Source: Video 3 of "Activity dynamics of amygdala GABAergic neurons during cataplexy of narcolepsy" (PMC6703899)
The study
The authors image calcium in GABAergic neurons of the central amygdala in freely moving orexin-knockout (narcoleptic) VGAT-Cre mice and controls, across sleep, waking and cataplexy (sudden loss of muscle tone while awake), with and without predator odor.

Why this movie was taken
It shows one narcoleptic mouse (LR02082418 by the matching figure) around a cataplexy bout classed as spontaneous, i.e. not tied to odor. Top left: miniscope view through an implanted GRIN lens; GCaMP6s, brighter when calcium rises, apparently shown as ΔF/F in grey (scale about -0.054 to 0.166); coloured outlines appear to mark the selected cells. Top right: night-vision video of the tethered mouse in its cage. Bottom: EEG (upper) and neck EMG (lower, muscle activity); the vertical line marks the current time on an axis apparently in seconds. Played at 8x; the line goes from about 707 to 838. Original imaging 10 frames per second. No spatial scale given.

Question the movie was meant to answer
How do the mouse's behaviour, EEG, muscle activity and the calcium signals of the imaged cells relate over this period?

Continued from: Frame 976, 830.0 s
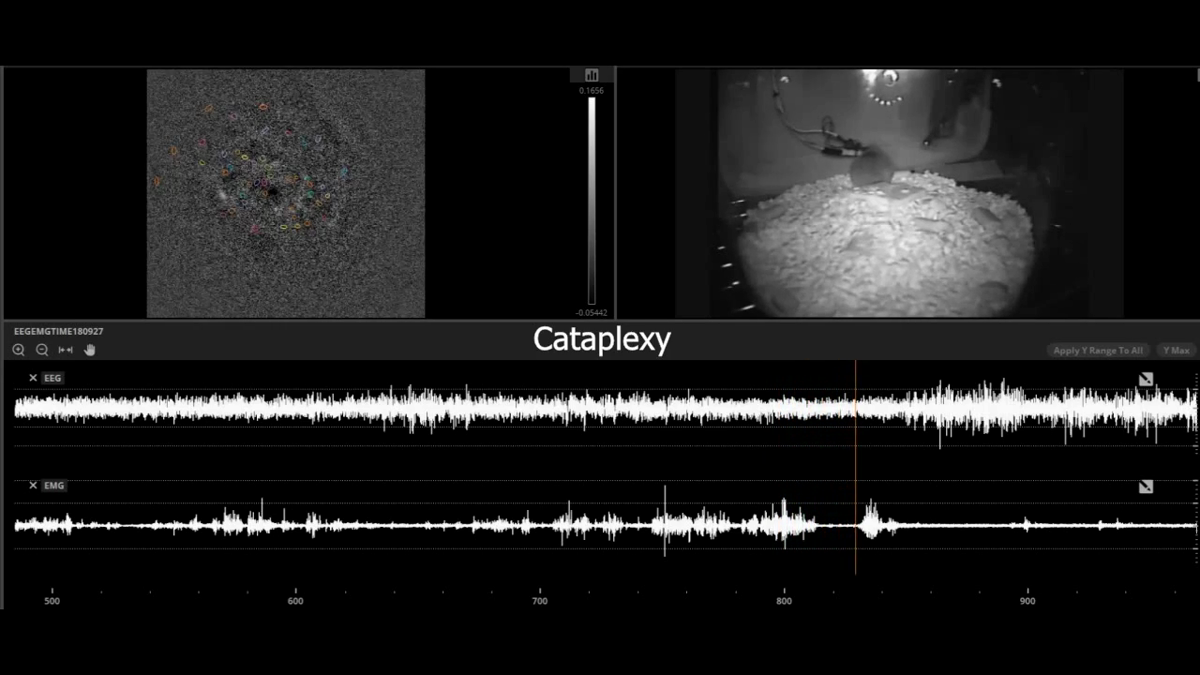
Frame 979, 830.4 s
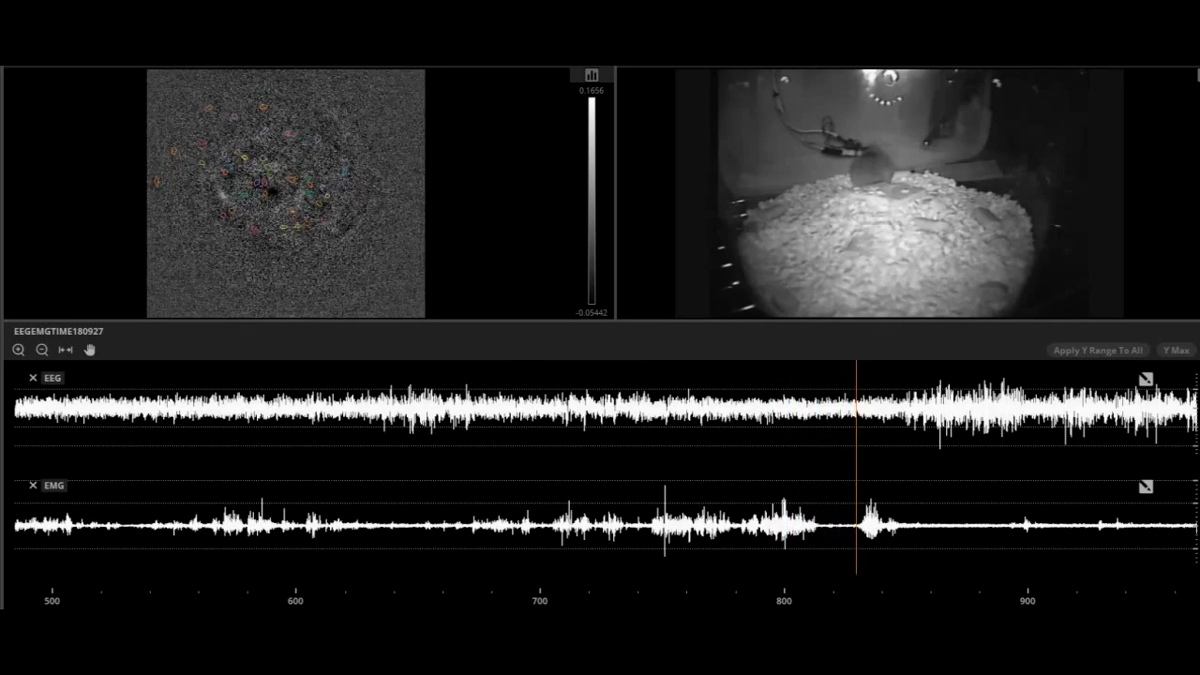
The mouse is still paralysed although the authors' cataplexy label has just ended. Over less than half a second, to about 829.8 s on the display's clock, its body stays slumped against the wall, neck EMG remains flat and the EEG does not change. Its motoneurons are therefore probably still inhibited; on the trace, muscle activity begins to rise about 1.5 s later and bursts at about 832 s.

The label also began 3 to 4 s before the EMG went fully flat, about when it had halved and the mouse stood nearly still. The onset may thus mark partial loss of tone, with collapse completing it, while epoch-based scoring or a small timing offset could account for the early end. Collapse and complete EMG loss coincided, so those signals time full paralysis better than the label does.

The amygdala GABAergic neurons show no clear new recruitment: the faint left-hand signal persists, and other changes are no larger than background flicker. No calcium event marks the labelled end of the attack.

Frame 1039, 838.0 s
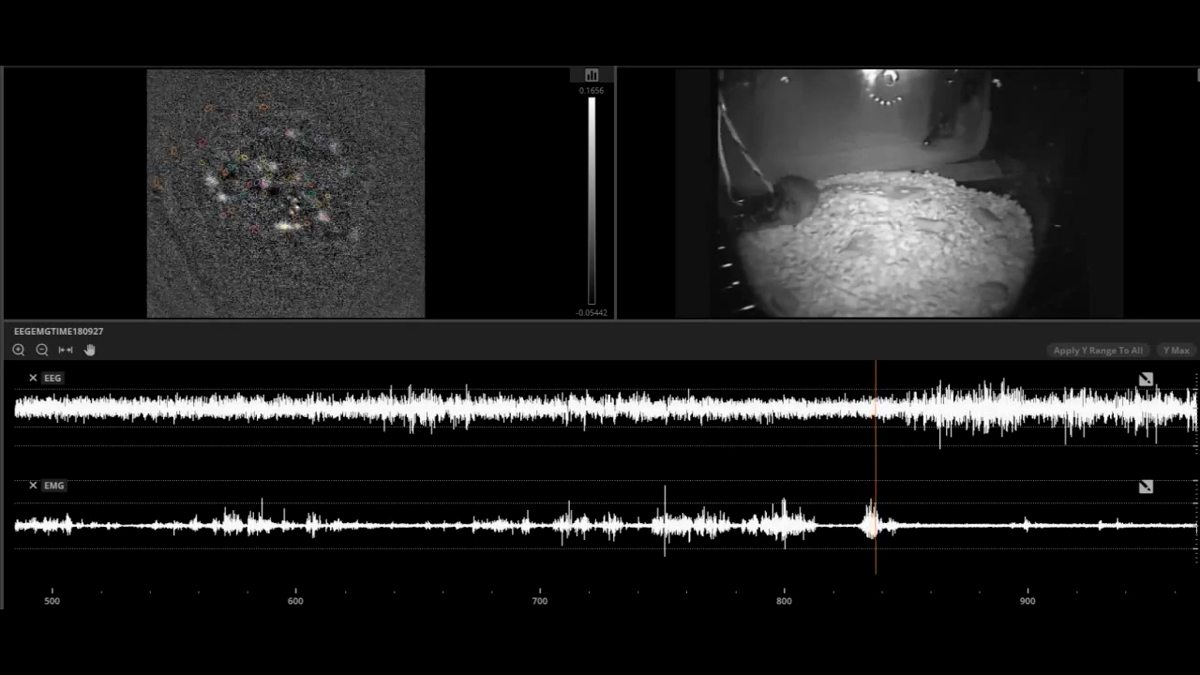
The mouse comes out of cataplexy and returns directly to purposeful movement, as its motoneurons are probably released from inhibition after about 18 s. As the display's clock moves from about 829.8 to 837.5 s, the head is the first to stir, dropping and turning at about 830.5 s. Neck EMG starts to rise near 831 s and bursts from about 832 s, the head and shoulders come round, and the mouse walks along the bedding to its edge. The EEG keeps its low amplitude, so paralysis ends without an obvious cortical transition.

Amygdala GABAergic neurons brighten with or after this recovery. A low cell rises weakly with the first head movement, a central and an upper cell are briefly bright near 832 to 833 s, and a lower-right one flashes near 834.7 s. From about 835.5 s left-hand, upper and upper-right cells build up, and the low-cluster pair is brightest at the end. Long streaks outside the cluster show that movement contributes, but the staggered, cell-sized rises suggest firing. Within the pair, the neuron that flared after the collapse brightens only moderately, while its neighbour, which also flashed during exploration near 793 s, is now the brighter. The pair is thus two cells with different histories, neither of them active only in cataplexy. In this bout, activity is low in late atonia and rises with renewed movement.

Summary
In narcolepsy, loss of orexin probably lets GABAergic neurons of the central amygdala inhibit the brainstem areas that normally hold REM-like paralysis in check. From about 707 to 809 s on the display's clock, the mouse is awake: it turns, rests (about 733 to 745 s), walks and explores. Single neurons brighten for seconds, one of them three times before 736 s. The largest co-activation, about half of the sites that brighten in this movie, comes at 766 to 772 s during exploration and has mostly drained by 784 s. Weaker activity returns from about 785 s and passes from cell to cell until the mouse rears at about 808 s. Neck EMG halves near 809 s, goes flat by 813 s, and the body collapses at 812.5 s. Amygdala activity is waning as tone is lost. A low-cluster neuron then flares from 814.8 to about 820 s in a motionless animal, and the field is near baseline until recovery. The head stirs at about 830.5 s, EMG bursts from 832 s, the mouse walks, and several neurons are bright again by 837 s. The EEG stays low in amplitude throughout, so paralysis starts and ends without an obvious cortical transition.

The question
The movie answers this partly. Behaviour and muscle activity agree clearly: the mouse rears with tone at 809 s (frame labelled 811.1 s), collapses as EMG goes flat near 812.5 s, and walks after EMG returns near 832 s (frame labelled 838.0 s). The EEG barely distinguishes these states. Amygdala activity is raised before collapse, peaks with the rear and falls as tone is lost; it flares once in a few cells about 2 s after collapse, is low in late atonia and rises with renewed movement. Stronger recruitment occurs in exploration without atonia, so the signal is not specific to cataplexy. Bright cells keep their positions, and vigorous walking near 755 s leaves the field dark, so most cell-sized events are probably calcium and not displacement. One bout and a filtered, clipped display still prevent any causal conclusion.

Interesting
First, the clearest amygdala event of the attack follows the collapse, about 10 s before EMG returns. In the companion movie of an emotion-linked bout, several cells also brighten together in mid-atonia, with the body nearly still. Firing during paralysis could help sustain it, or report the animal's experience of it. Confidence is high for the timing here, low for the role. Silencing these neurons optogenetically at onset or mid-attack would separate starting from maintaining.

Second, two neighbouring low-cluster neurons behave differently: one flashes in exploration near 793 s and again on walking, the other brightens with the rear, flares after collapse and rises moderately on walking. They could encode arousal, effort or salience to different degrees. Confidence is moderate that they are separate cells. Demixed traces aligned to many bouts, rears and locomotion onsets would test it.

Third, the displayed trace shows EMG falling quiet by about 850 s, then larger EEG deflections. The mouse probably enters NREM sleep soon after the attack, perhaps through narcoleptic state instability or accumulated sleep pressure. Confidence is moderate for sleep, low for a link with cataplexy. EEG spectra, and sleep latency after cataplexy compared with matched active waking, would test it.

